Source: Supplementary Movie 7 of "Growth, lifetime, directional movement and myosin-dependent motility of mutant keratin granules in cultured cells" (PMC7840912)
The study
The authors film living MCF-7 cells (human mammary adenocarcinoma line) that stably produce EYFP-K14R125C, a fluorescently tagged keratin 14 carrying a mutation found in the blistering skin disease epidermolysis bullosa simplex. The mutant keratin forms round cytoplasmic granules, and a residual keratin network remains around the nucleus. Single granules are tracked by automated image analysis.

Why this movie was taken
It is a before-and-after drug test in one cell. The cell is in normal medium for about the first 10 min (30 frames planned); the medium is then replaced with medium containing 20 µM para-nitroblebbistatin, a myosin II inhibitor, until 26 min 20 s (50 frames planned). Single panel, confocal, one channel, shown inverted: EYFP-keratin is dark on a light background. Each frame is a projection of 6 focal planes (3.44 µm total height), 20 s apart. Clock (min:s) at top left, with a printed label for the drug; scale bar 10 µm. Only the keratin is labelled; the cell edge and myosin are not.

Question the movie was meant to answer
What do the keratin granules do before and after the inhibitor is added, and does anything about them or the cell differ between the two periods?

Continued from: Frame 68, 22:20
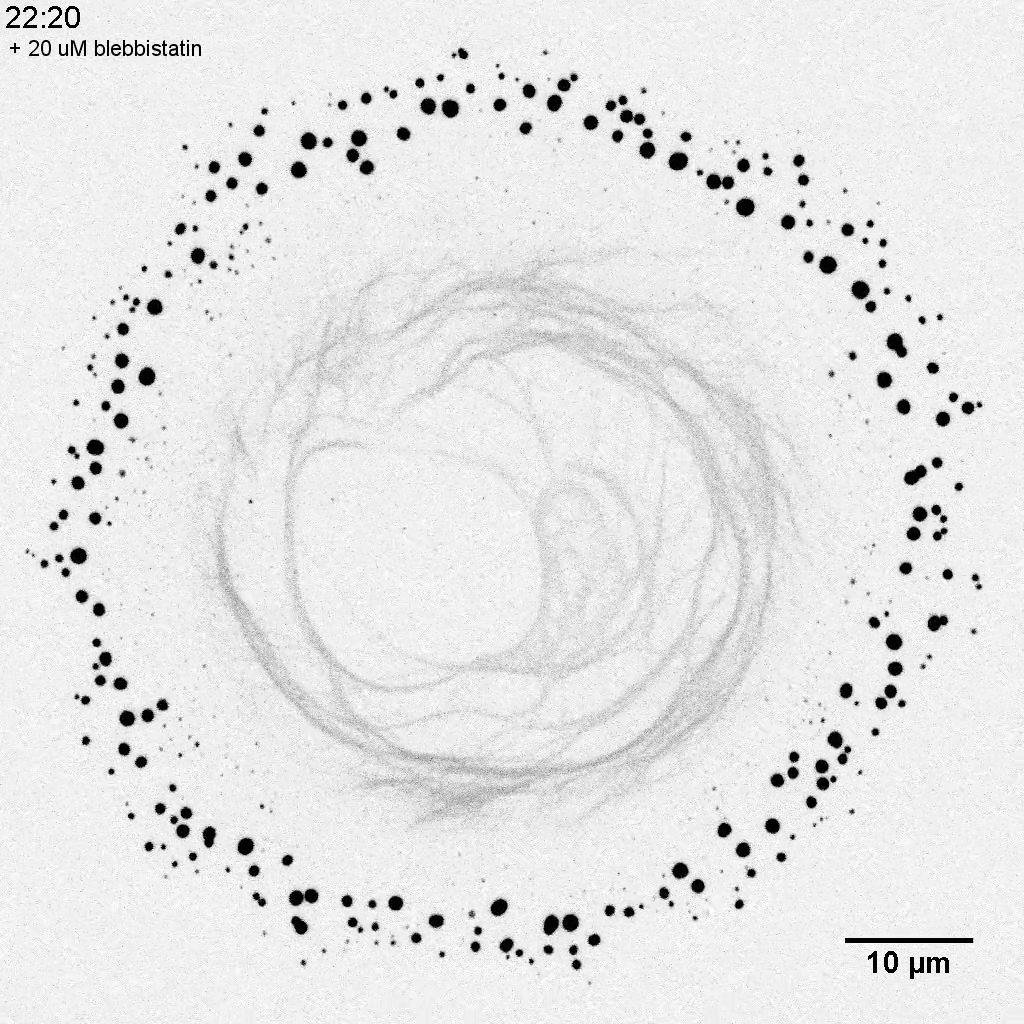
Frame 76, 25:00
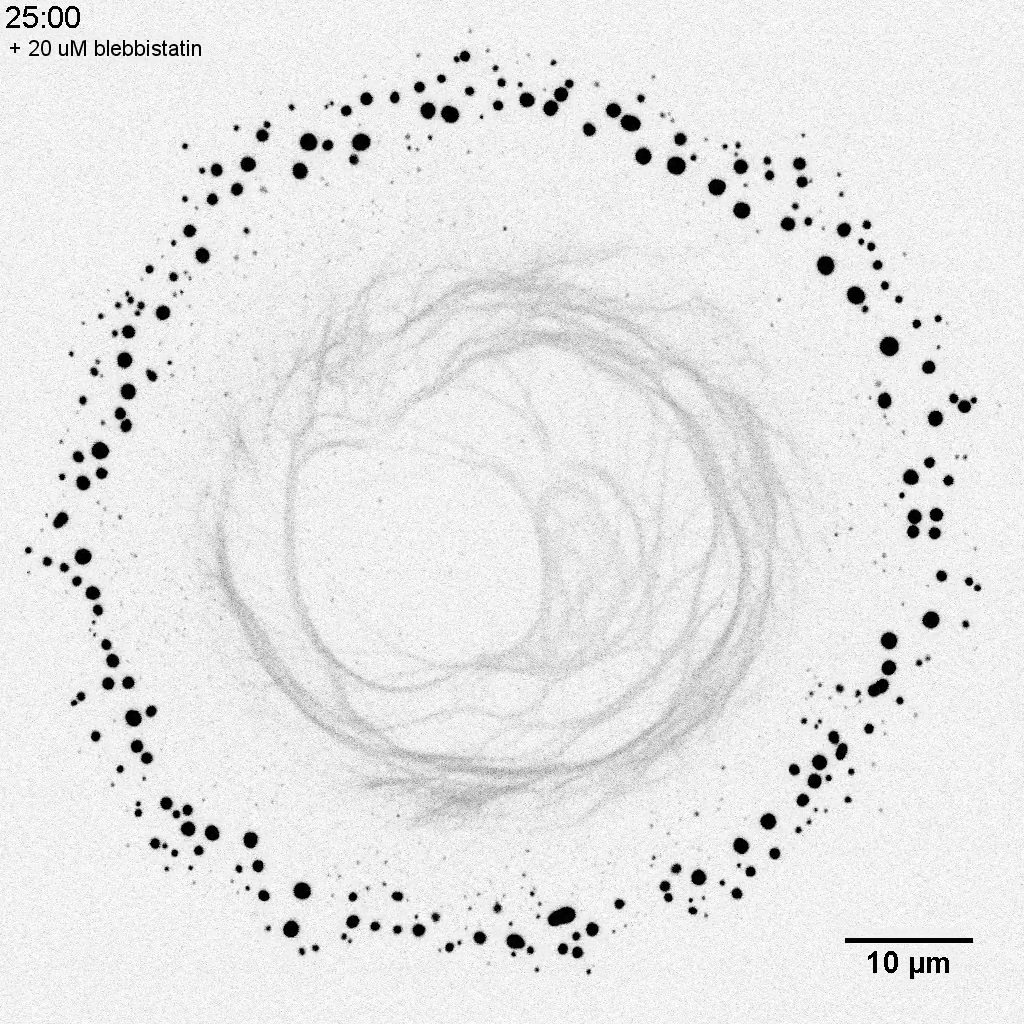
About 14 minutes into inhibitor treatment, the cell takes apart a run of neighbouring granules along one stretch of inner rim, so reduced contractility still has not blocked disassembly. Three shrink almost together between 22:40 and 23:40. One of them is only a trace by 23:40, amid a cluster of specks that thins again by 25:00. Two larger granules elsewhere on the rim shrink slowly until about 24:00 and then faster, and are small by 25:00, while an outer neighbour persists. Single granules also dwindle in most other parts of the rim, so this run of neighbours needs no shared trigger; they may simply have reached the rim together.

Inward movement remains about 0.4 µm in 160 s, with no further slowing. Close pairs still fuse: one is round by 25:00, while two large granules that touched near 23:20 and joined by 24:20 remain elongated at 25:00, as large contents may rearrange slowly. The perinuclear network and the belt's outer outline hardly change, so the cell shows no collapse or marked spreading.

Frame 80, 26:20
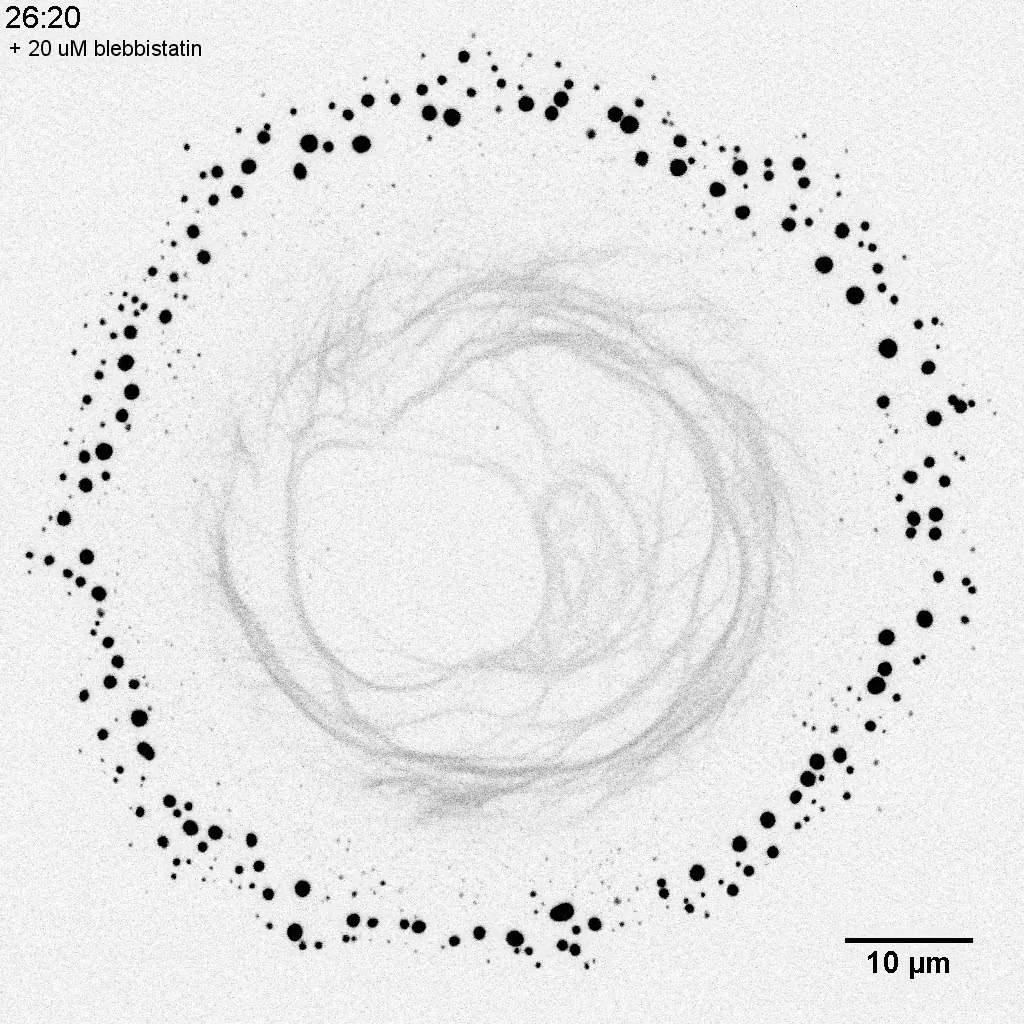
By the end of the recording, 16 min into the inhibitor period, the cell still carries granules inward, but slowly: about 0.2 µm in 80 s on average, half the baseline rate.

Turnover persists. At the inner rim, one medium granule shrinks by 25:40 and is gone by 26:20. Its neighbour shrinks faster after about 25:20 and falls to a trace among specks, while an adjacent lobed pair outside it rounds into one granule that persists. Other inner granules vanish around the belt. Several lobed pairs round up, and the large pair that joined by 24:20 has become a short oval two minutes later, so large contents still flow together.

The network holds. The belt's outer margin has crept outward by only about half a micrometre since before treatment, but its inner rim lies about 2 µm farther from the nucleus all round the cell. Together, these periods suggest that myosin II helps set transport speed, and so how far granules get before dissolving, but is not essential for fusion or dissolution. The slowing began abruptly at the medium change, which argues against gradual decline. With one cell, no vehicle control and unlabelled actin, an effect of medium exchange remains possible.

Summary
This cell continually recycles mutant keratin through granules. Tiny granules appear near the outer margin, grow at least partly by fusion, travel toward the nucleus and fall apart at the inner rim of the belt. Dissolution is gradual at first and then accelerates: a granule loses area for about 2 to 2.5 min and most of its substance in the last minute. Specks, probably fragments plus recondensed subunits, become more numerous nearby for roughly a minute. The separate perinuclear network stays nearly unchanged, with no sign of granules joining it.

From 00:00 to 09:40 the cell carries granules inward at a steady 0.29 µm/min while fusing and dissolving them. At 10:00–10:20 a whole-cell or focus shift, probably from the medium exchange, briefly disturbs the picture; I do not read it as a drug response. By 11:00 inward movement has dropped abruptly to about 0.13 µm/min, and it stays near 0.15 µm/min to 26:20. Fusion, dissolution and formation continue. Myosin II pulling probably sets part of the transport speed, while actin assembly at the edge, unlabelled here, could supply the rest. In growth cones, blebbistatin likewise cuts actin flow by up to half, and edge polymerization largely explains the remainder (PMC3281045); on fibroblast lamellipodia the effect is smaller (PMC5299216).

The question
Largely answered for this cell. Before the inhibitor, granules form, fuse, move inward and dissolve. Afterward they do all of this, but move inward at half the earlier speed, whatever their size or position in the belt. Dissolutions fall little, from about 12 to 10 per minute over the whole cell, close to counting error. Fusions are about a quarter to a third less frequent, perhaps because slower granules meet less often; this count depends on when touching granules are scored as joined. The network holds, and the outer margin creeps outward by only about half a micrometre, so the cell neither collapses nor spreads markedly. The slowing starts within the first minute and does not deepen, which argues against gradual decline. An untreated companion cell (Supplementary Movie 1) keeps 0.28–0.33 µm/min for an hour, and a treated one with labelled actin (Supplementary Movie 10) also slows. With one cell here, no vehicle control and no washout, an effect of the medium exchange itself is not excluded.

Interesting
1. The inner rim moves outward during treatment, by about 2 µm all round the cell, beginning soon after the drug. Granules dissolve on average 29.4 µm from the cell centre before it and 31.2 µm at the end. This nearly equals the distance the slowed granules have failed to travel (about 2.1 µm), as expected if each granule dissolves after a set time rather than at a fixed place. Sure of the shift; the set-time reading is a guess, since the dissolving zone could itself move as the cell relaxes. In the untreated companion cell the belt moves slightly inward instead. Test: follow granules from birth to dissolution in many treated, vehicle-treated and washed-out cells.

2. Neighbouring granules sometimes dissolve together (around 05:00 and 22:40–23:40), but over the whole movie dissolutions are not clustered in space and time; if anything they are spaced apart. A local kinase or chaperone burst is therefore not needed, and each granule may follow its own clock. The spacing may only reflect granules arriving one behind another. Test: phosphosite mutants or kinase inhibitors, and local photoconversion to follow released keratin.

3. Fused pairs become round within tens of seconds to a few minutes. A very large pair that joined at about 24:20 is a short oval by 26:20, so its contents flow rather than being set solid. Fairly sure of the rounding; whether larger pairs are slower is unclear, because other large pairs rounded in under a minute. Test: relaxation time against size at higher frame rate, and FRAP within granules.

